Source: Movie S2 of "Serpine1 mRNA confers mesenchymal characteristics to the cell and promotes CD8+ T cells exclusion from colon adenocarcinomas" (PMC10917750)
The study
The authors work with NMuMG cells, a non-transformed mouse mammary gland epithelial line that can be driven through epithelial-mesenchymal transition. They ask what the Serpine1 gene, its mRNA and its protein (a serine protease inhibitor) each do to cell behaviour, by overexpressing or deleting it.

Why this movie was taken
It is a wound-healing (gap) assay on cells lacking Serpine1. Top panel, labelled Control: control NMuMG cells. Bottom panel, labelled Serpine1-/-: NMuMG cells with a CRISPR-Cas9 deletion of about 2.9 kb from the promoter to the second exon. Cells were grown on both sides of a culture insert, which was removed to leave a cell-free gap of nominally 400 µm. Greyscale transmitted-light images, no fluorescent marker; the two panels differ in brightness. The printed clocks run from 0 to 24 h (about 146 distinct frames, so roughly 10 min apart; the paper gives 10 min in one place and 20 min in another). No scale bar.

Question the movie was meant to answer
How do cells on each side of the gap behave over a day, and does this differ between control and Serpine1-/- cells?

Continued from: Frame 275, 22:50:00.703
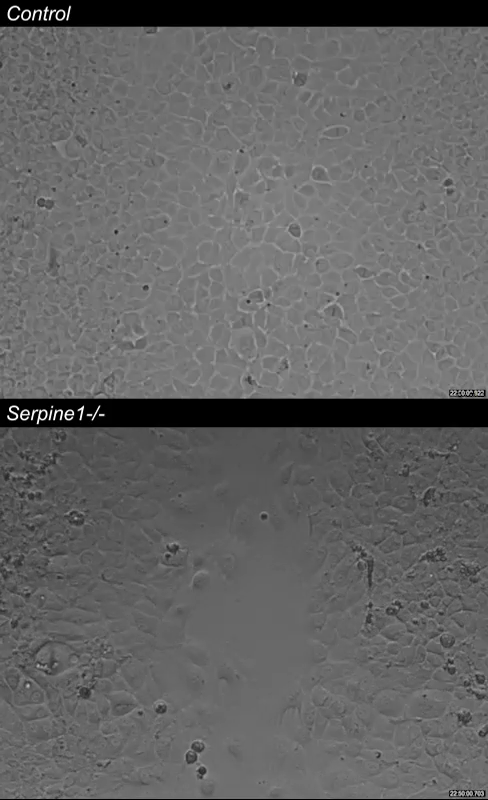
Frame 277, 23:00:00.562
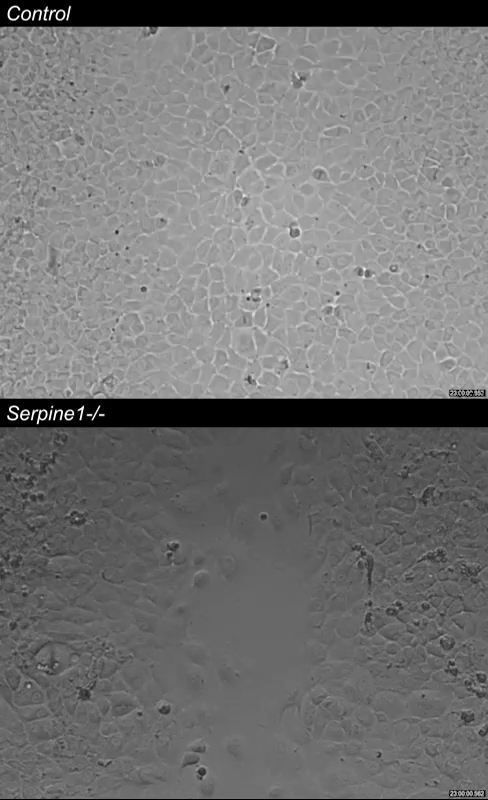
The dividing Serpine1-/- cell at the lower left front now passes the re-spreading test: within ten minutes its two rounded daughters become flatter, angular bodies against the substrate, while the dark body beside them stays compact, as expected of dying cells or debris. Without PAI-1, cells can therefore still relax mitotic cortical tension and quickly rebuild adhesion at a free edge. Neither front clearly gains ground, so slow attachment after division is an unlikely main cause of the lag, though one cell cannot settle this.

In the control epithelium, the barred cell lower right of the seam becomes two adjoining bodies, so the bar was probably a metaphase plate or early furrow. An angular cell above it contracts into a dark pair, and pairs far to the left and right have flattened. The dark seam cell becomes smaller and two-lobed, leaving division or death open. Neighbours stay in contact, and the remaining bright gaps at lower left close.

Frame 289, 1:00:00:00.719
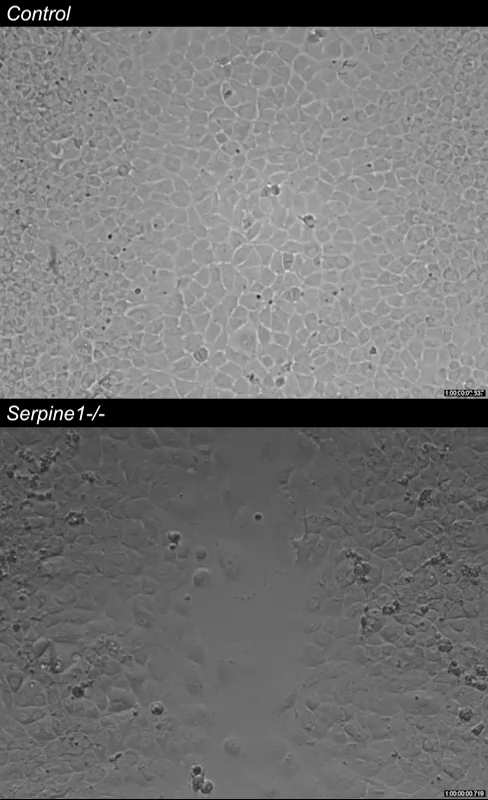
By 24 h the control cells have restored a continuous epithelium, while the Serpine1-/- sheets still face an open gap, widest in the middle, although the control gap started wider. The slower knockout closure is therefore not explained by a larger starting gap.

Control cells keep dividing: the oval cell upper right of the seam splits at 23:10 and flattens by 23:20. The dark two-lobed cell disappears into the sheet within ten minutes, favouring division over death. Two neighbours left of the seam round and pair, then flatten by 23:50, without lasting holes.

A second Serpine1-/- cell at the lower left front rounds by 23:30 and appears paired at 24:00, probably another division, while the dense body touching it stays compact. The dark strand behind the right front breaks up and its middle part is gone by 24:00, as debris shed or cleared from the sheet would be. Knockout cells thus still divide at a free edge and keep some net advance, leaving inefficient traction, adhesion turnover or coordination as plausible limits. Rescue experiments and independent clones would be needed to attribute this to PAI-1.

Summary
NMuMG cells close the gap as sheets: edge cells protrude and spread, while cells behind stay in contact and follow, presumably through cadherin junctions and integrin traction. At 0 h both genotypes form packed layers with straight margins. Control edges show thin rims, probably lamellipodia, within 10 minutes. The control fronts then advance at a nearly constant rate, about 7% of the starting gap per hour, until they meet: a third is covered by 6 h, leader-like cells run ahead from about 8 h, and the sheets are practically one epithelium by 19 h. Advance then stops while cells continue to round, pair and re-spread, and the seam fades.

Serpine1-/- fronts barely move for about 1.5 h, speed up to roughly half the control rate between 6 and 11 h, then slow again and advance unevenly. They still polarise, protrude and divide; one pair at the front re-spreads between 22:50 and 23:00. At 24 h their gap remains open, widest in the middle. The movie measures neither force, adhesion nor proteolysis.

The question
Cells on both sides advance in both genotypes, but Serpine1-/- sheets close more slowly. The movie answers this clearly for these two fields, but only partly for Serpine1 function in general. At 06:20 the gaps are similarly wide; by 14:10 the control gap is much narrower, and by 20:00 it is closed while the knockout gap is open. At 24:00 the knockout has closed roughly 60 to 70% of its starting width. The unequal starting gaps do not explain this: the control advances further both in image distance and as a fraction of its gap. In the paper's Movie S3, another Serpine1-/- field closes only about a quarter by 24 h, while knockout cells re-expressing Serpine1wt or Serpine1ATG* close about 70% and 85%. Slow closure thus recurs and looks reversible, though its extent varies; the ATG* construct, by its name probably without a start codon, leaves it open whether the protein is what matters. Unmatched brightness, density and clonal differences remain unresolved.

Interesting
1. Dark granular clumps accumulate in the Serpine1-/- sheets, mostly behind the fronts: persistent dark area rises about fivefold from 3 to 20 h, while in control it stays low. They could be dying or shed cells. The accumulation is fairly certain, its cause is not. Live caspase-3/7 and membrane-integrity dyes, with rescue and independent clones, would test this.

2. At 24:00 control cells around the former seam are larger than the crowded cells far to the left, and a vacuole-like landmark deep in the left knockout sheet barely moves. Front-row spreading may supply much of the advance. I am moderately confident; segmented cell areas and velocity maps would measure it.

3. Many control divisions occur near the seam as closure finishes, and around 15:20 to 16:10 rounding cells draw back and briefly leave an open patch. Spreading may release density-dependent arrest, perhaps through YAP. I am confident of the divisions but not of enrichment or mechanism. FUCCI or EdU mapping, YAP staining and blocking proliferation would test both the link and whether closure needs division.

